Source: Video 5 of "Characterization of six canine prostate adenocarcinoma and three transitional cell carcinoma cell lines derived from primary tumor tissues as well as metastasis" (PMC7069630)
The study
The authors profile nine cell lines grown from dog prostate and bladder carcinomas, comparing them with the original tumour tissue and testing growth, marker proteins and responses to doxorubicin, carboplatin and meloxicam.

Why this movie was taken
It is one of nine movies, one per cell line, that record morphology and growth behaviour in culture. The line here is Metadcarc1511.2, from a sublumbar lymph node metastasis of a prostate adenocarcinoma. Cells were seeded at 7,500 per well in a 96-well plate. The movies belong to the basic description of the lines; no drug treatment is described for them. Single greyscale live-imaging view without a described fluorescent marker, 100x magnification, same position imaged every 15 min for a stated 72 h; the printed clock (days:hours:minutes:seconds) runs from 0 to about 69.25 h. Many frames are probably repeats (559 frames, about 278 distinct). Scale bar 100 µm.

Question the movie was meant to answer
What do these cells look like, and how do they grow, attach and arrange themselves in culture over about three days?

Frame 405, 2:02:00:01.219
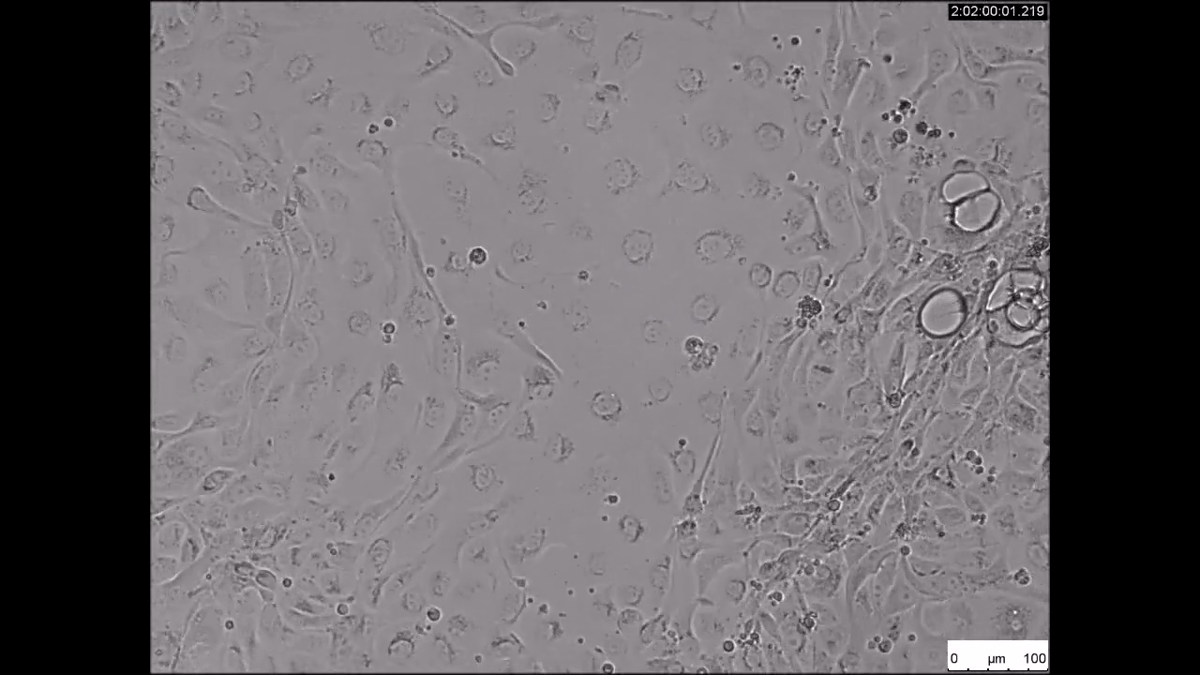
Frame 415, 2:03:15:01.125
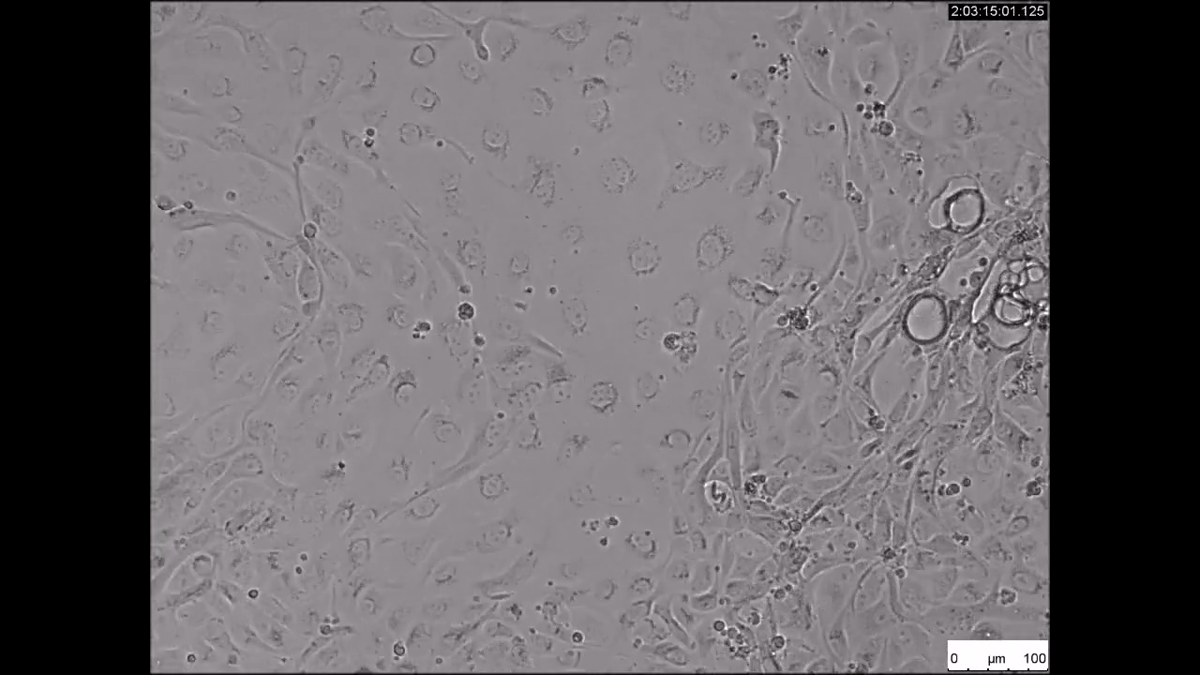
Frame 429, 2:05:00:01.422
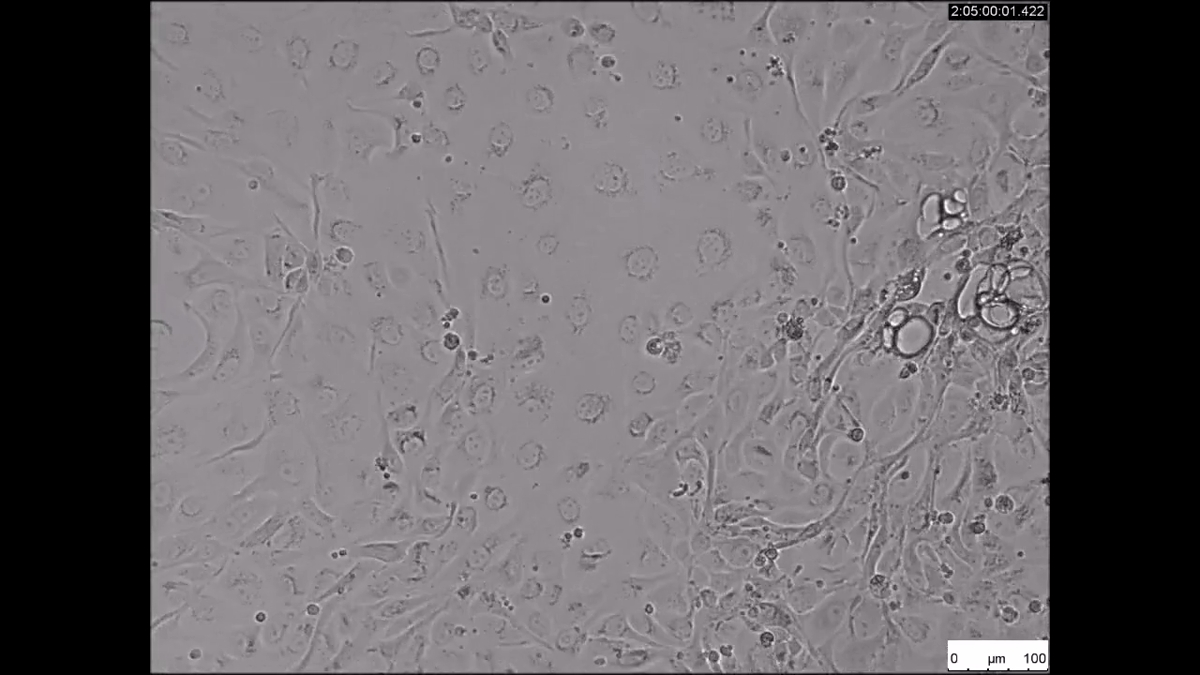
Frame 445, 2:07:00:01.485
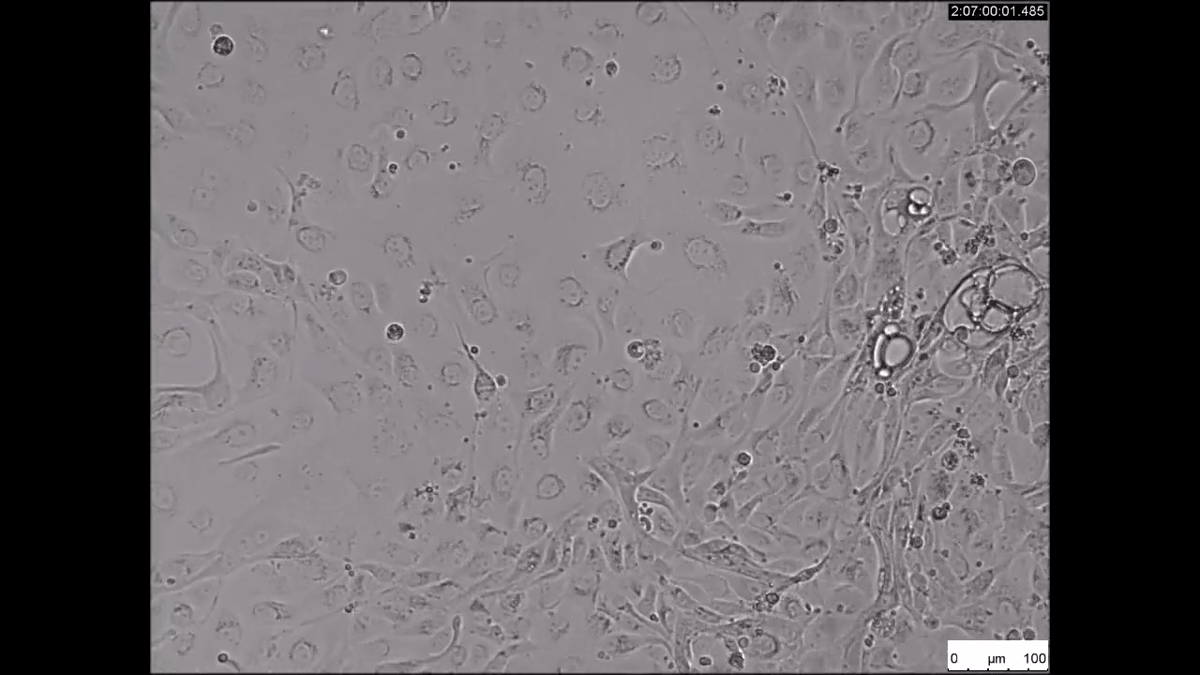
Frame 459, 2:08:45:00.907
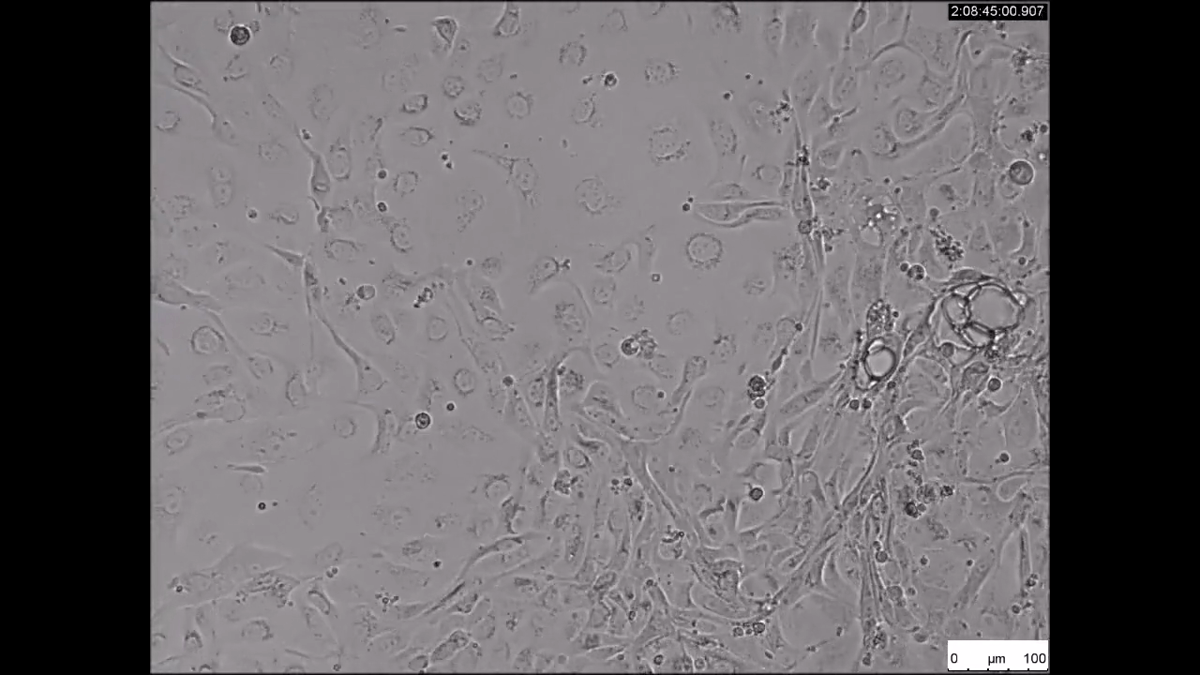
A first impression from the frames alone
A lasting outer wall holds chambers that repeatedly fuse, vanish and reform like a living foam. At 49 h 15 the compartment has spokes and an inner ring; by 58 h 45 one round chamber dominates; by 61 h 15 a broad oval faces a bubble cluster; by 64 h a single large chamber has returned. The outer boundary lasts about 20 h throughout. The shared curved partitions resemble a foam of sealed fluid compartments. Inference: vacuole fusion and new formation in one giant cell, or cells dividing up a common lumen.

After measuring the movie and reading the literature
One bubble-filled tumour body rebuilds its chambers
In a dog prostate-cancer culture, one walled cluster of clear chambers slowly swelled one chamber to nearly 60 µm, lost that layout within half an hour, and then kept a different set of chambers for 8 hours; the paper shows such vacuoles only as still images.

What cannot be settled comes first: the movie has no membrane or nuclear label and one focal plane. Whether the chambers are vacuoles of one cell, of several cells, or parts of a shared lumen is untested, as are fusion and rupture.

What is seen is one compartment, followed for 20 h. The first reader was right that a lasting boundary encloses changing partitions, but the sequence is simpler than described. After a phase with spokes, one round chamber swells from 48 to about 59 µm over 11 h, with small dips, and becomes nearly circular. Between 60 h 45 and 61 h 15 that layout is lost. A broad clear space beside a cluster of small chambers follows and lasts to the end, so nothing large 'returns' at 64 h. Later, small chambers in the cluster give way to one of about 30 µm. That makes one wholesale change and two smaller ones.

The abrupt change is more than drift. Similarity inside the compartment drops from 0.76-0.94 per step to 0.29 and 0.12, while surrounding cells keep their usual similarity and sharpness. A tipping of the body alone cannot be excluded for that one event.

The best explanation is giant vacuoles in one or a few tumour cells. The paper lists cytoplasmic vacuoles in four lines including this one, and its stained pellet shows cells with several empty compartments. Chambers or rings were seen in the three listed lines viewed and in none of the three unlisted lines viewed. The match is imperfect, since vacuoles are also plain in the figure for TCC1506. Two of two early rings ended as single blebbing masses, which suggests each was a cell.

Evidence against one cell is real: the compartment is 80-90 µm across, larger than any stained cell seen; several nucleus-like bodies lie along its wall; and a neighbouring ring shrank from 86 to 54 µm in 30 min, as a leaking lumen might.

The nearest known result is the merging of vacuoles into one giant vacuole in detached, drug-treated mammary cells. Vacuole rupture is known in acinar cells, and spontaneous giant vacuoles are reviewed. What remains new is small: in one body of an untreated line, a nearly 60 µm chamber is lost and a chambered form persists for 8 h. Other rings and bodies here died or broke up, so no general rule follows. It is a new case of a known kind.

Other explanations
1. Cells dividing up or surrounding a common lumen (multicellular lumen or dome): about 15%. For: nucleus-like bodies along the wall, aligned cells around the neighbouring ring, its shrinkage from 86 to 54 µm in 30 min. Against: stained single cells with several compartments. The deciding test, a nuclear and membrane label, cannot be run on this movie. (A cluster of separately vacuolated cells, 30%, is counted in the best explanation.)
2. Static folded walls seen through focus change or rotation: about 4%. Against: the inside decorrelates (0.29, 0.12) while the surroundings keep usual correlation and sharpness, and one chamber enlarges over 11 h. For: without a z-stack, a turning or tipping of the body alone at 491-495 is not excluded; sharpness inside did dip, 12.9 to 11.8.
3. Cell-in-cell (entosis) with a degrading inner cell: about 5%. For: faint coiled content in the round chamber at 539-559. Against: other chambers are optically empty and no entry was seen.
4. Bubbles, stage drift or splice: about 1%. Against: no whole-field step above about 4 px after frame 433, although that drift estimate is rough because cells move.

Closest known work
Nearest: PMC11542918 (opened, passages): vacuoles enlarge and merge into one giant vacuole filling an epithelial cell, in time-lapse. Same: slow growth to one dominant chamber. Differs: detached human MCF-10A cells treated with latrunculin.
PMC7069630 (opened): vacuoles in the same line, fixed, no dynamics.
PMC6023832 (opened, passages): vacuoles in pancreatic acinar cells rupture or fuse with the plasma membrane. Differs: inducer used, 'giant' means over 2.5 µm.
PMC5342458 (opened, passages): review; giant vacuoles can arise spontaneously, and macropinosomes fuse into vacuoles.
Search openings only, not opened: PMC4329815 and PMC8261248 (methuosis), PMC10690596 (domes), PMC7563411 (entosis).
Left as new: in 1 compartment of an untreated line, loss of a layout with a nearly 60 µm chamber, followed by 8 h with a different chamber layout.

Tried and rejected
Rejected: the fuse-vanish-reform cycle as first written; the 61 h 15 and 64 h states are one state. Discarded contours: frames 441 and 443 (outer wall), ring 377-379 (field edge), small round chamber after 547 (neighbouring walls). The S2 'ring' at frame 71 is an open gap. The correlation test was run on one compartment only, not on the S3 bodies. A large lower-left ring in the first 30 h of this movie was not followed. Four searches for these lines, canine carcinoma vacuoles or spontaneous vacuole dynamics gave no match in titles and openings.

